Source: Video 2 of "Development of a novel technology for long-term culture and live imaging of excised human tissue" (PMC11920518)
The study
The authors culture pieces of unfixed human abdominal skin removed at surgery, infusing medium through microneedles inserted from the epidermal side, and film cells, matrix fibres and appendages by confocal microscopy in a stage-top culture device.

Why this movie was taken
It is one of a set of time-lapse recordings of structures inside the cultured skin, here capillary vessels and immune cells ("immune cell-like cells" in the text) in the dermis. Blue: nuclei (live nuclear dye), plus autofluorescence of elastin fibres (high intensity) and collagen fibres (low intensity). Green: cell membrane dye. Red: mitochondria dye. Single merged panel. The clock (hh:mm) runs from 00:00 to 12:00; 49 frames, about 15 min apart if evenly spaced. Scale bar 10 µm. No drug or stimulus is mentioned.

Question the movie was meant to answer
Can capillaries and the cells around them be followed at single-cell level in excised skin, and what, if anything, changes in their position, shape or labelling over time?

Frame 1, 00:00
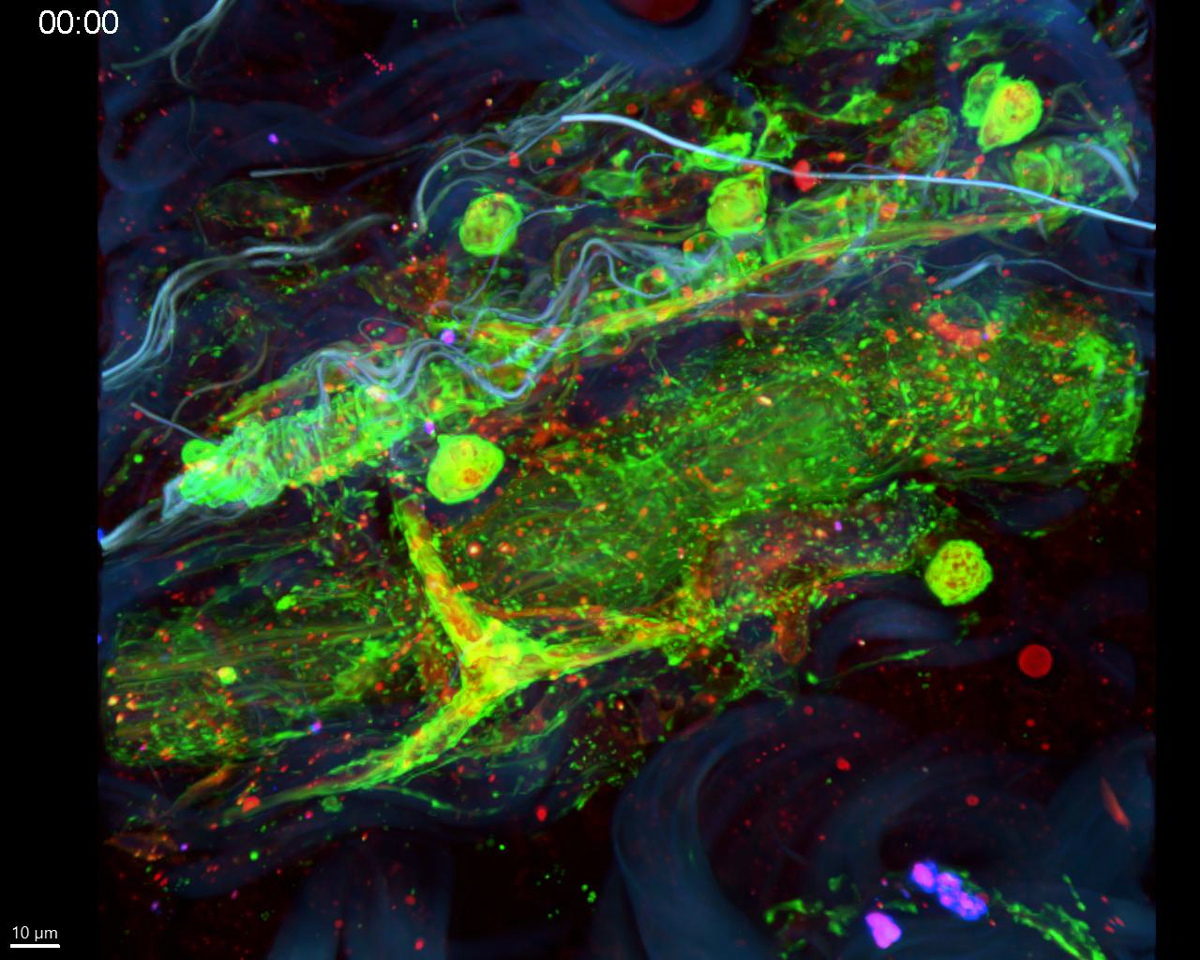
This is living human dermis, a sparsely populated collagen and elastin matrix crossed by small vessels. In intact skin, endothelial tubes carry blood, mural cells wrap and support them, and resident immune cells and fibroblasts occupy the surrounding space. Excision has removed blood flow and recruitment from the circulation, so infused medium must sustain whatever remains. The movie tests whether these cells persist, move or deteriorate over 12 hours.

At the start, the architecture is well preserved. A narrow vessel, roughly 15 µm across, carries closely spaced membrane-dye ridges around its circumference, probably mural cell wrapping, and wavy elastin fibres run along it. Beside it lies a tube 30–35 µm wide with punctate membrane staining, perhaps a larger blood or lymphatic microvessel. A three-armed structure with strong membrane and mitochondrial signal stretches along this tube, each arm 35–50 µm long. It may be one pericyte, fibroblast or dendritic cell, but a branch point of a thin capillary would look similar; it is called the three-armed cell here. Several rounded cells, about 12–15 µm across, sit outside the vessels; their position fits resident immune cells such as mast cells or macrophages, but no lineage marker confirms this.

Nuclear dye is bright in only a few compact or clustered bodies away from the vessels, which could be lobed granulocyte nuclei or condensed, dying ones. The vessels, the three-armed cell and the rounded cells show no clear nuclei, so the dye has probably not reached or entered them well. One frame cannot establish viability or motility.

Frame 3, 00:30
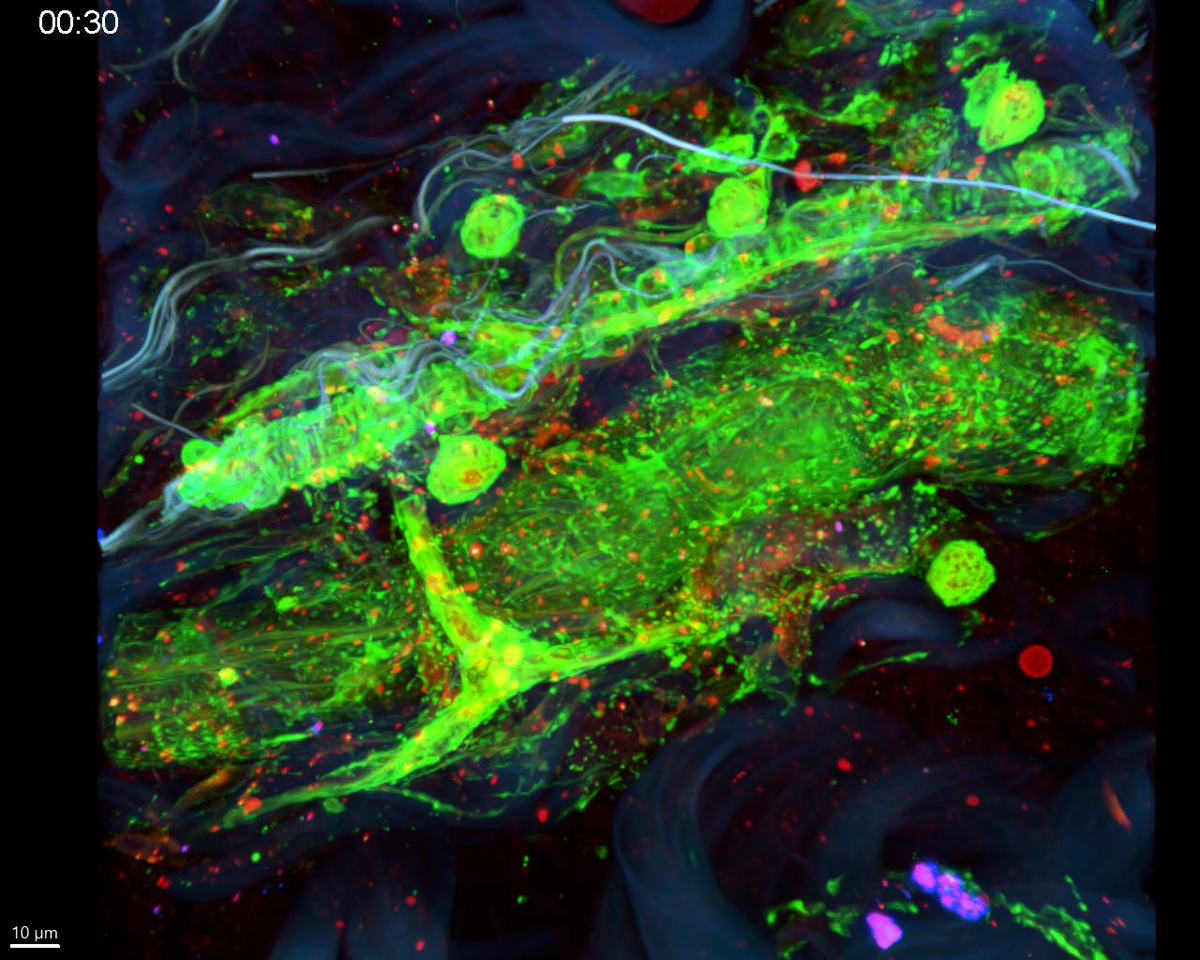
The cells hold their positions while their two dyes change in opposite directions. Membrane dye strengthens in the narrow vessel's wall, the larger tube, the three-armed cell and the rounded cells, most of it within the first 15 minutes. The likeliest cause is dye still diffusing through the matrix and partitioning into lipid, perhaps with some endocytosis, rather than cells making new membrane.

Diffuse mitochondrial signal falls over the same half hour, by about 15–20% in all five bright rounded cells and the three-armed cell's centre, and by a third in its arm along the larger tube, where a fine process also fades. The elastin and compact nuclei do not dim in that channel, so neither a shift in focus nor masking by membrane dye explains the loss. If the mitochondrial dye depends on membrane potential, as several such dyes do [PMC10627182], this could be partial depolarization. The similar timing in many cells fits bleaching or washout of the dye just as well. Bright puncta in the mitochondrial channel persist around the larger tube and in the matrix, so not every punctum need be a living mitochondrion.

The rounded cells neither migrate nor send out clear protrusions, and the compact nuclei keep their form. That fits settled resident cells, but half an hour is too short to rule out slow movement.

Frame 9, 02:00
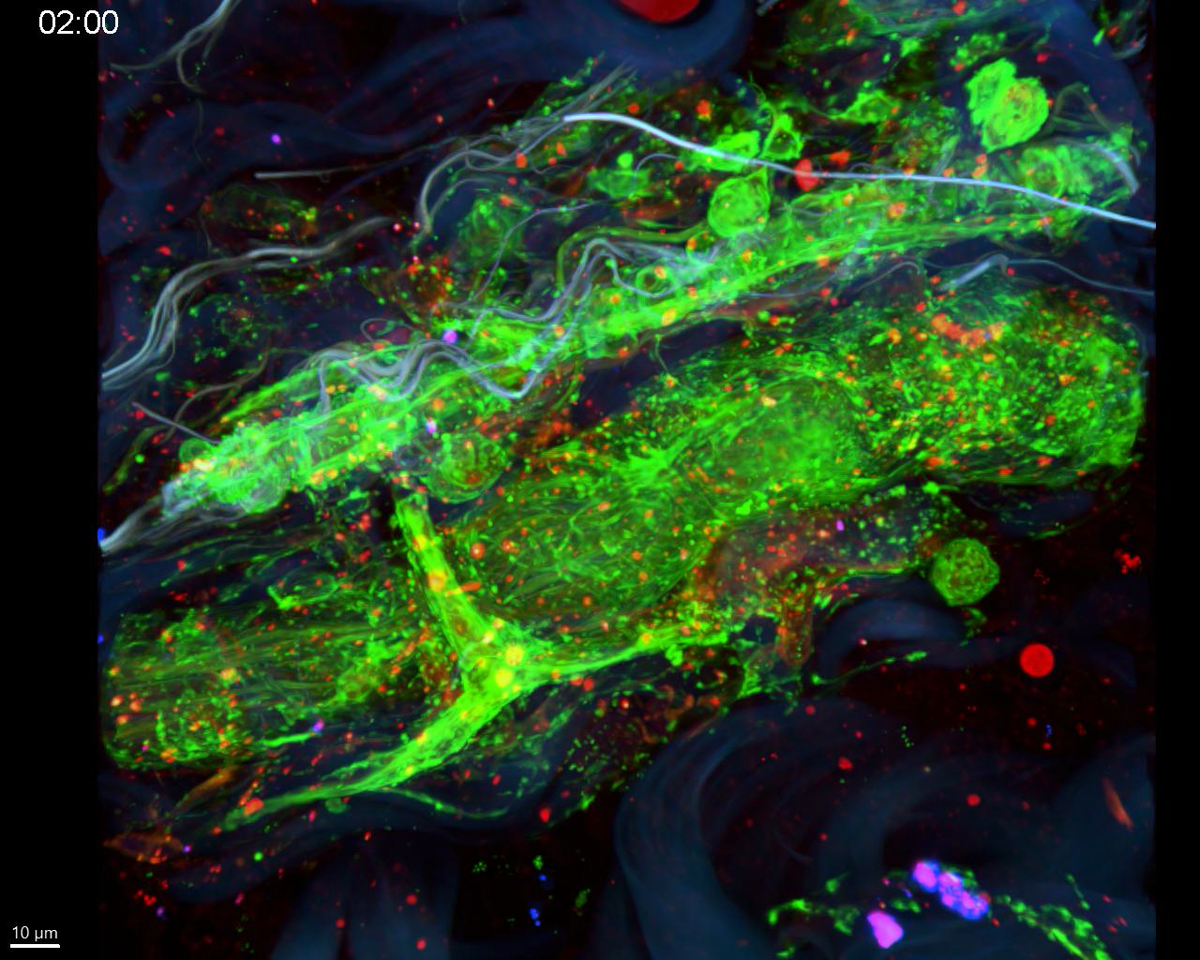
The rounded cells are losing both dyes, mitochondrial signal first and membrane dye afterwards at a different time in each cell. By 02:00 their diffuse mitochondrial signal is down to about half or less of its starting level. Membrane dye drops most steeply between 01:00 and 01:15 in the cell just outside the narrow vessel, by about a third, and in the one near the tip of the three-armed cell's upper arm, by about a fifth. By 02:00 these two have lost roughly 40–55% of their peak, and the isolated cell beside the larger tube has dimmed over an hour to a similar extent. The cells stay in place with a meshed surface. Failing plasma membranes, as in necrotic lysis, are a likely cause; dye efflux from living cells or mast-cell degranulation is possible, though no discharged granule cloud is visible.

The narrow vessel's wrapping also begins to go. Between 01:15 and 02:00 one stretch of rings fades and uncovers a lengthwise strand, as if one mural cell lost its dye before its neighbours. A brief depth shift at 01:30 does not explain these losses, because they remain when the tissue returns.

Another rounded cell against the narrow vessel and the pair near its far end keep strong membrane dye, so the membrane loss is selective. The three-armed cell keeps its shape and bright mitochondrial puncta, but its diffuse mitochondrial signal has also halved and its arm along the larger tube narrows from about 7 to 4 µm. Depolarization therefore remains possible there, as does dye loss or bleaching.

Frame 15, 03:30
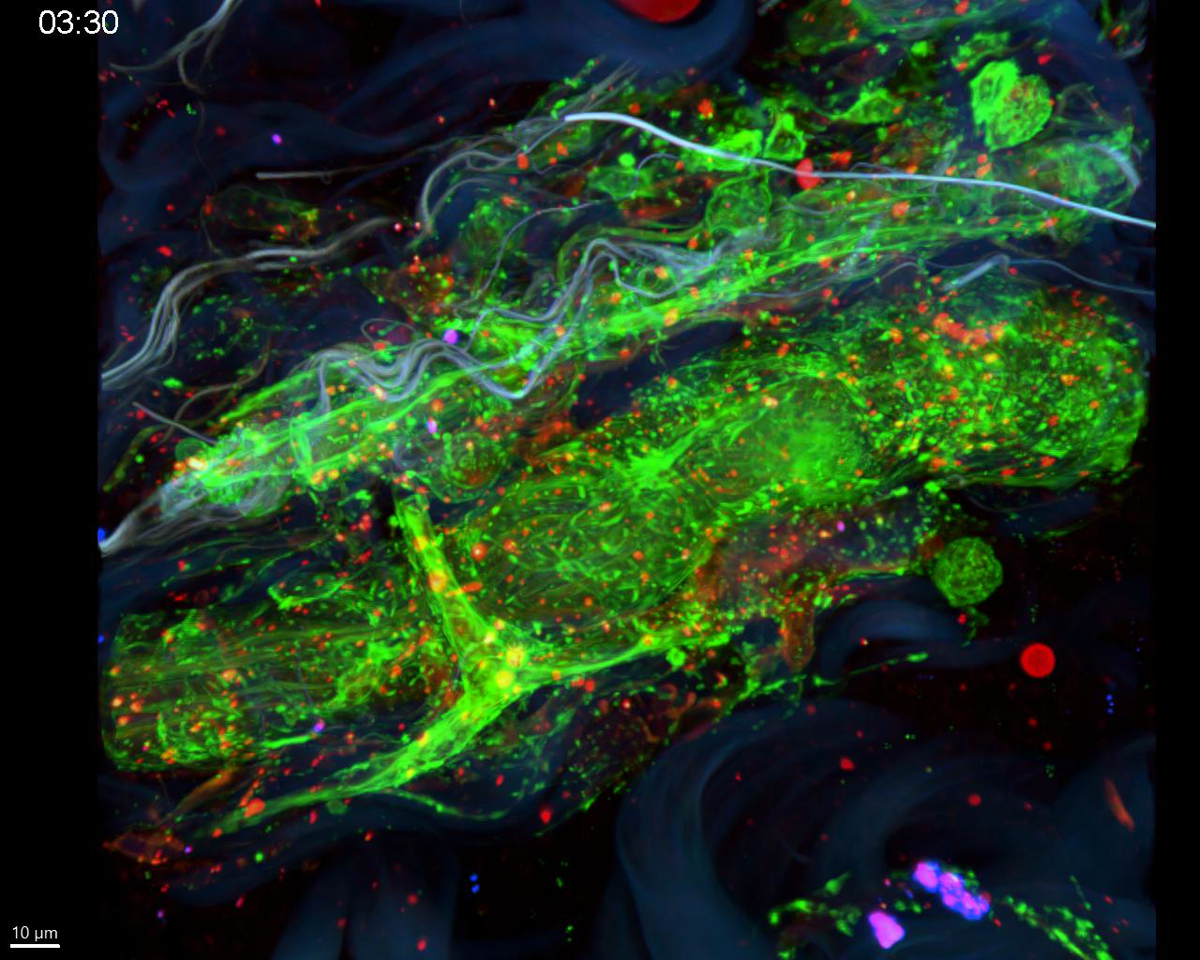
The loss of membrane dye spreads to another rounded cell and strips much of the narrow vessel's wrapping. The rounded cell against that vessel, a survivor in the last note, drops by about a third between 02:00 and 02:45 and ends as a dim outline; the image stamped 02:15 repeats the one before, so the start cannot be timed more closely. Near that vessel's far end lies a pair of cells. One member fades gradually through the whole interval, losing about a fifth of its membrane dye and uncovering its remaining mitochondrial signal, while its partner stays bright.

Cells that dimmed earlier remain as outlines in place, and none shows fragmentation or a newly bright, compact nucleus. The isolated cell has not shrunk; its outline has widened from about 13 to nearly 14 µm since the start. Slight swelling with dye leakage fits oncotic, necrotic injury better than classical apoptosis. In cultured cells, swelling does precede membrane permeabilization in several forms of necrosis [PMC10657445]. Without a death marker, dye efflux from living cells remains possible.

The narrow vessel loses most of its rings, leaving lengthwise strands, probably endothelial borders or mural processes. The three-armed cell dims only modestly and keeps its arms, while the larger tube retains dense membrane and mitochondrial puncta and a bright star-shaped focus of membrane dye. Such uneven loss argues against bleaching alone and suggests differences in cell vulnerability or dye retention.

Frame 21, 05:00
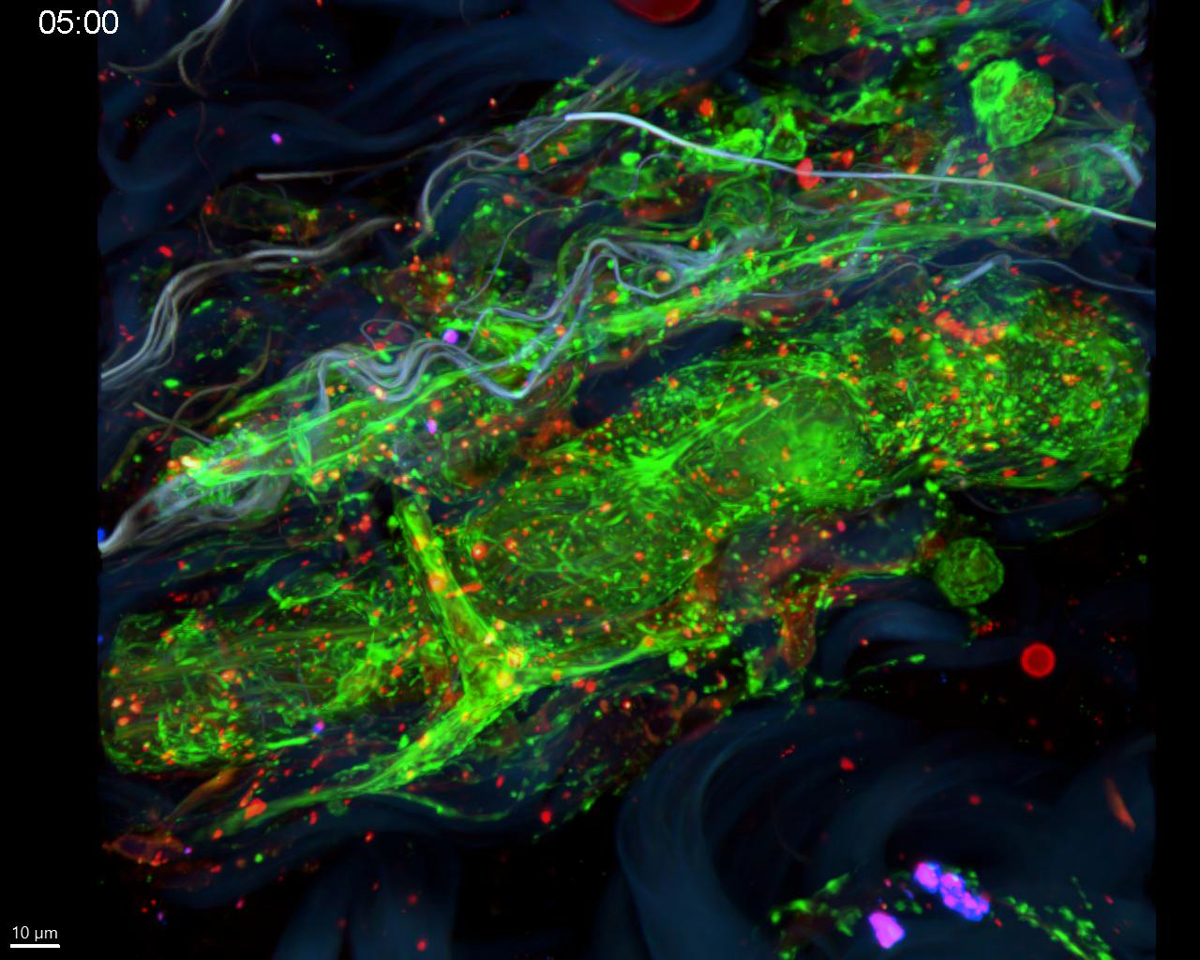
The wave of abrupt cell failures has paused, and the tissue now changes only slowly. No further rounded cell suddenly loses its membrane dye over these 90 minutes. The cells that dimmed earlier keep their positions as faint outlines. The isolated one beside the larger tube still shows a meshed surface three hours after it dimmed, so its membrane remains have neither dispersed nor been visibly engulfed. This fits a permeabilized shell, though a living cell that has lost dye is not excluded.

In the partly faded cell near the narrow vessel's far end, the mitochondrial puncta become less distinct, perhaps through depolarization or dye loss after its membrane signal fell. The narrow vessel's wall and the three-armed cell dim slightly, probably from gradual dye loss or bleaching, but their strands and arms do not retract. The larger tube keeps its outline and both kinds of puncta. Its structure is therefore maintained, but persistence alone does not prove viability.

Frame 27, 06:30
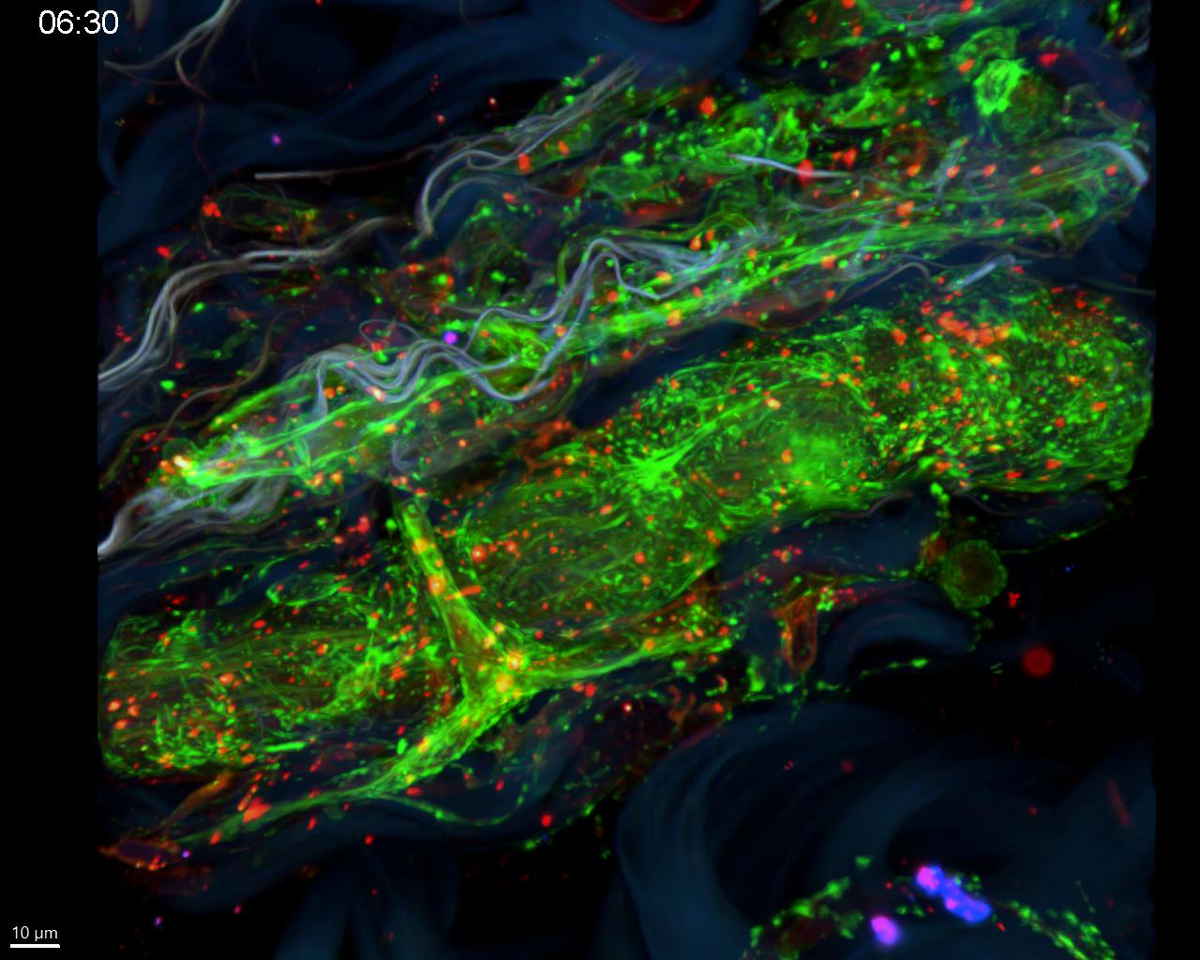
One more rounded cell fails before the tissue shifts. In the pair near the narrow vessel's far end, the member that had been fading slowly loses about a quarter of its membrane dye between 05:00 and 05:30, with a matching fall in mitochondrial signal. Its smooth margin breaks up into small bright beads, and by 06:00 it is a dim mesh. The 05:15 image repeats 05:00, so the drop may have taken 30 minutes or less. A plasma membrane that gave way after long deterioration would explain this, though efflux is not excluded. Its partner stays bright and carries short spikes, so focus or bleaching cannot account for the difference.

The further losses at 06:30 are mostly not biological. An elastin fibre crossing the narrow vessel loses most of its visible length, a hazy mitochondria-bearing patch beside the larger tube vanishes, and the compact nuclei change outline. Living cells would hardly remove an elastic fibre in minutes; the tissue more likely shifted in depth.

The larger tube keeps its form and mitochondrial puncta. The three-armed cell keeps its three arms.

Clusters of mitochondrial-channel specks recur in nearly empty matrix near the isolated rounded cell, as they have since the first hours. Each is a short chain of similar dots in a different place each time, as expected if one drifting particle is caught repeatedly during the depth scan.

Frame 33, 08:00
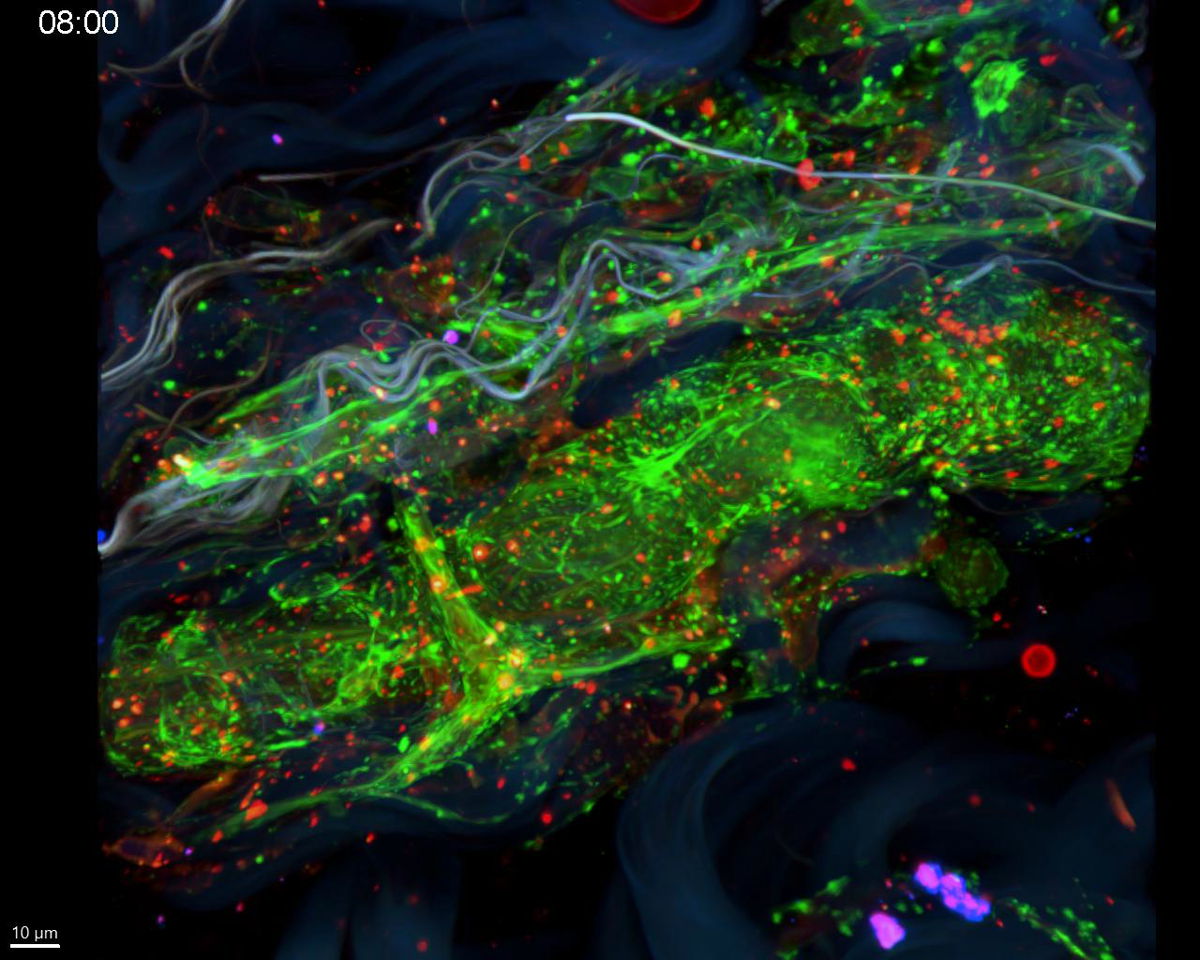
The tissue is back in view, and the change that continues is slow dye loss. By 06:45 the fibre crossing the narrow vessel has regained nearly its full length, the hazy mitochondria-bearing patch beside the larger tube has returned, and the compact nuclei are again visibly lobed. Such a joint recovery supports refocusing, not repair. From 07:15 the far part of the fibre dims again, so a smaller depth offset persists.

No rounded cell abruptly loses its membrane dye between 06:45 and 08:00. The isolated one remains as a dim, meshed shell that fades a little further, which still fits a membrane remnant losing dye, although a quiescent living cell is possible. The larger tube keeps its outline.

The three-armed cell keeps its upper arm, but the arm leading away from both vessels thins from about 5 to 4 µm as its sheath-like outer part dims and leaves a brighter core. The other arms hardly change over this time, so it is not a simple effect of focus. Local membrane loss, retraction of the outer part or leakage of dye could each produce it.

Near the isolated cell, chains of mitochondrial-channel dots keep changing place by a few micrometres without clear net travel. No cell body joins them, so drifting debris in fluid-filled matrix is the simplest explanation.

